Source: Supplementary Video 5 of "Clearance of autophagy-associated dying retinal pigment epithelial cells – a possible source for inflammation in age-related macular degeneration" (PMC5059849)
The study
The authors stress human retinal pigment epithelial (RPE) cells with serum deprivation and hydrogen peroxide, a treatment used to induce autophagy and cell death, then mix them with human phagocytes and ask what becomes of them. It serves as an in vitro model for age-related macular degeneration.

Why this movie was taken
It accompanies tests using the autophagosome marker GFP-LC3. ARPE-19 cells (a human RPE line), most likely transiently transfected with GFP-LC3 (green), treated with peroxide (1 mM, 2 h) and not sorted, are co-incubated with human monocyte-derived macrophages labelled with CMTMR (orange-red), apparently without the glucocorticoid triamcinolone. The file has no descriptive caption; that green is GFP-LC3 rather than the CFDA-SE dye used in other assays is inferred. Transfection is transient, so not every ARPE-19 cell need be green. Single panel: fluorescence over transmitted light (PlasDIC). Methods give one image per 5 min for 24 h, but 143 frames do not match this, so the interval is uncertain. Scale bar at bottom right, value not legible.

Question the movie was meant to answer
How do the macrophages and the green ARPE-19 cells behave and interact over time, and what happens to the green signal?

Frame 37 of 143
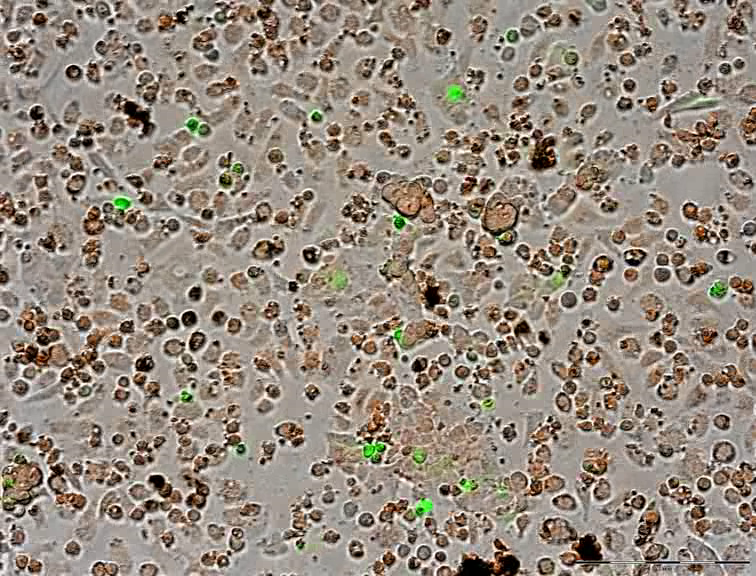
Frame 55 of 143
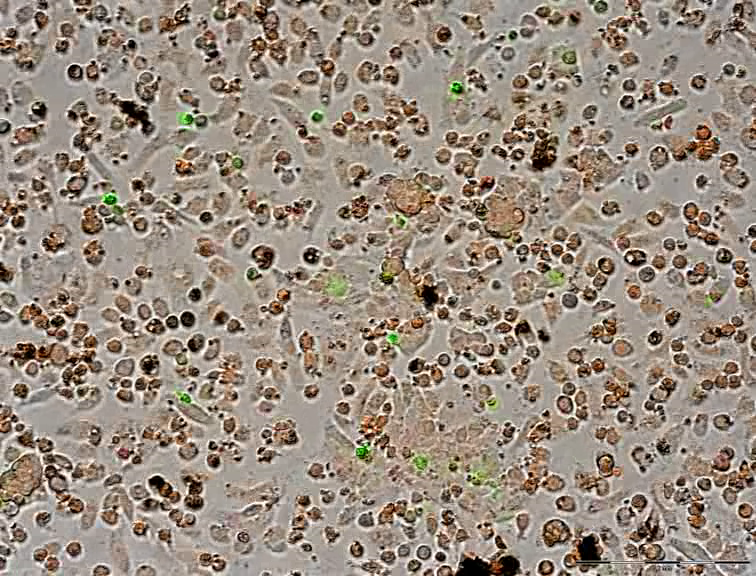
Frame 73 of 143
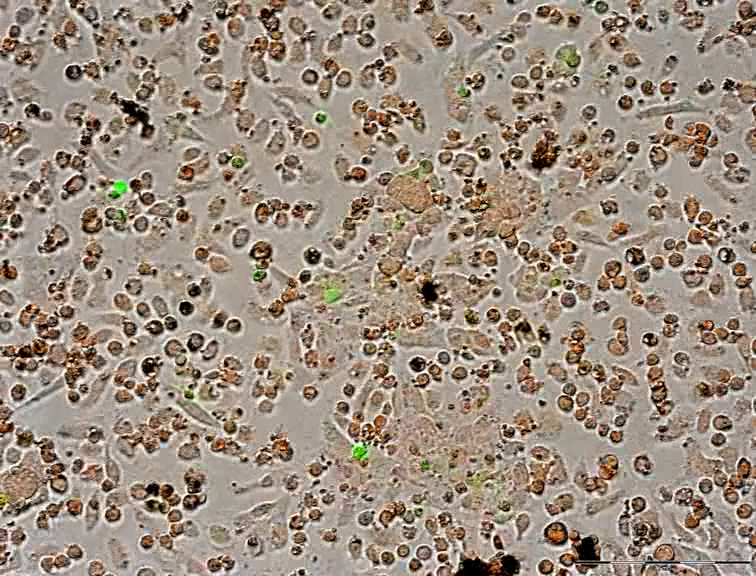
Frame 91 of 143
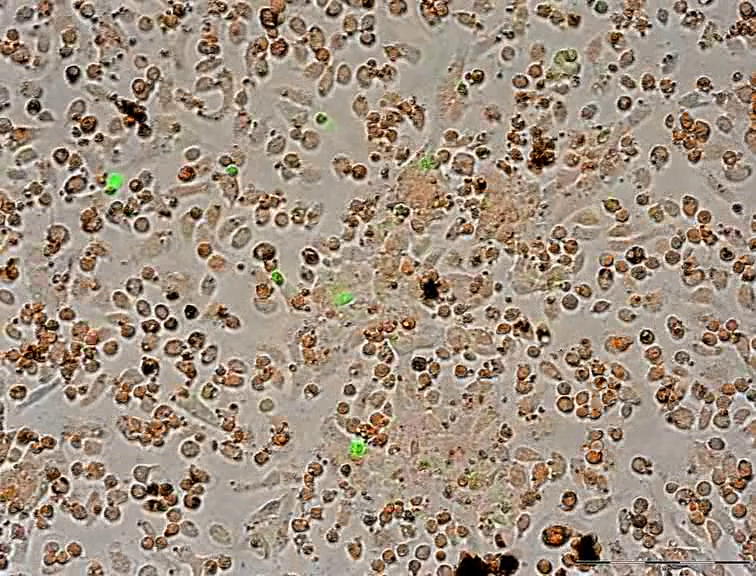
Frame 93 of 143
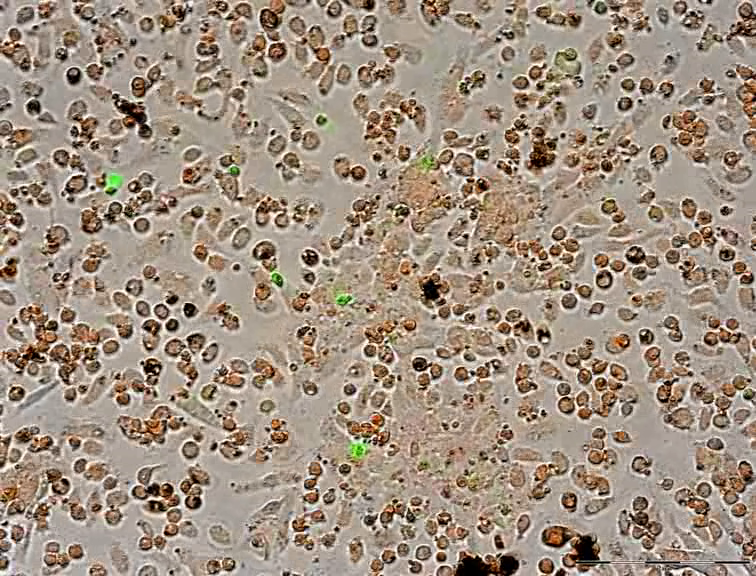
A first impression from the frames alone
A cell with little or no visible GFP-LC3 switches on mid-movie, brightens, then balloons and empties. Seen: a round, grey, dark-rimmed cell sits here around frames 25-41 with no clear GFP-LC3. It is clearly green by about frame 49, brighter and more oval by 86-94, a larger pale balloon at 114, and gone by 118. The notes take it up only once it is already green, so the gain is unexplained. Almost every other cell only loses signal. Established: LC3 is degraded in lysosomes, so blocked autophagic flux can raise GFP-LC3, and transient expression can start late. Inference: it may be an ARPE-19 cell accumulating reporter before lytic death, or a phagocyte that has acquired GFP. Rounding, refocusing or a different cell moving in are simpler alternatives.

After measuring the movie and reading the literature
A dim cell slowly lights up, then blanks
In one movie of stressed eye cells mixed with immune cells, one small round cell that starts with almost no green marker becomes clearly green over about 40 frames and then loses the green within about four; three of the other green cells brighten less cleanly before they fade, and the cause was not tested.

The cause of this event is untested: the files hold merged, compressed colour, with no death dye, inhibitor or second reporter. What can be measured is that the gain is real in one cell.

A small round cell left of centre in Video 5 is visible from the first frame and can be followed in transmitted light into its green phase, so no green cell moves in. It carries a faint olive tint at frames 1-12 and is indistinguishable from unlabelled cells at 20-35. Integrated green then climbs from about 3200 at frames 47-57 to 6100 at 60-73 and 10600 at 84-96, falls to 6600 by 107-113 and is at background from 117. The field as a whole loses green meanwhile.

Some of the described drama is not biology. The one-frame switch at 46-47 arrives as a compression block, so onset time is unknown. The 'balloon' at 114-116 is mainly a straight-edged colour block, and a small dark remnant survives beneath it. Measurements that do not fit a simple story are a dip at 76-82, probably technical but untested, and the 40% decline before the abrupt loss.

A near-negative start with strong gain was found in 1 of 38 tracks. A looser rise-then-collapse covers 4 of 38, including the subject, and the other three are less secure: neighbours may mix in the cluster, the spread cell was not tracked early, and the central cell only doubles. Two other flagged tracks showed little or no gain. Video 7, the only fair comparison, gave no clear repeat in 25 tracks.

My best guess, at about 60%, is a transfected ARPE-19 cell accumulating reporter before its membrane fails. It shows no orange excess beforehand and no green donor above threshold within about 80 pixels. Both tests are limited: many phagocytes are faint, dim debris would be missed, and the cell touches other cells as it brightens. Engulfment therefore stays possible at about 15%. Late expression after transient PEI transfection is simpler than blocked LC3 turnover, but a single-colour reporter cannot tell them apart.

The paper uses the movie to illustrate engulfment; Figure 6 plots phagocytosis at 8 h. It already reports more GFP-LC3-positive cells and brighter GFP in peroxide-treated populations, so what remains is one clean single-cell course. The nearest other opened paper, PMC7036848, images an LC3 reporter in ARPE-19 without this pattern in the passages read. Interest is modest: GFP-negative at one moment need not be a fixed state. Raw channels, a tandem reporter, inhibitors and a membrane-impermeant dye would decide.

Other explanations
1. Phagocyte acquiring GFP (about 15%). For: the cell touches a large dark cell and orange cells at about frames 52-76 while it brightens; in Video 7 a cell turns green beside a bursting donor; the orange test cannot exclude a faintly labelled phagocyte. Against: no donor above threshold within about 80 px, though dim debris would be missed; abrupt whole-cell loss. 2. Codec/contrast hiding a more constant signal (about 8% for the whole effect; certain contributor to the 46-47 step and the 'balloon'). Against: rise from about 3000 to 10600 after frame 47 while total green falls. 3. Unquenching of GFP by pH change (about 5%); untested. 4. Autofluorescence of a dying cell (about 5%). Against: reaches the level of dimmer transfected cells, then lost within about 4 frames. 5. Focus, rounding or a different cell moving in (about 2%). Against: near-zero integrated green in a sharp cell at frames 20-35 and continuous luma track. Remainder: unspecified.

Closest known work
Nearest opened: PMC5059849 (source) - same cells, reporter and stress; more GFP-LC3-positive cells and brighter GFP in populations. Left as new: a single-cell time course in 1 near-negative cell. PMC7036848 (opened, passages): time-lapse of pDENDRA-LC3 in ARPE-19 under resveratrol and inhibitors; no rise-then-collapse track or phagocyte co-culture in the passages read. Abstracts only: PMC9385206 (GFP is efficiently degraded in lysosomes in mammalian cells), PMC7094759 (flow cytometry of PEI-transfected populations). Searches on single-cell expression onset and GFP loss on rupture gave no direct match; that both are standard is established knowledge, not a paper I opened.

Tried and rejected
Luma template tracking lost the cell after frame 75; green-peak tracking used from 47. The automatic gainer survey gives false positives from breaks, merging and focus, so the main cases were viewed. Videos 3/4 as a dye control that cannot be synthesised failed because of background and contrast changes. Puncta versus diffuse LC3 not readable. Scale-bar label not legible in the main movie. Post-onset orange percentiles discarded because the index is coupled to green.

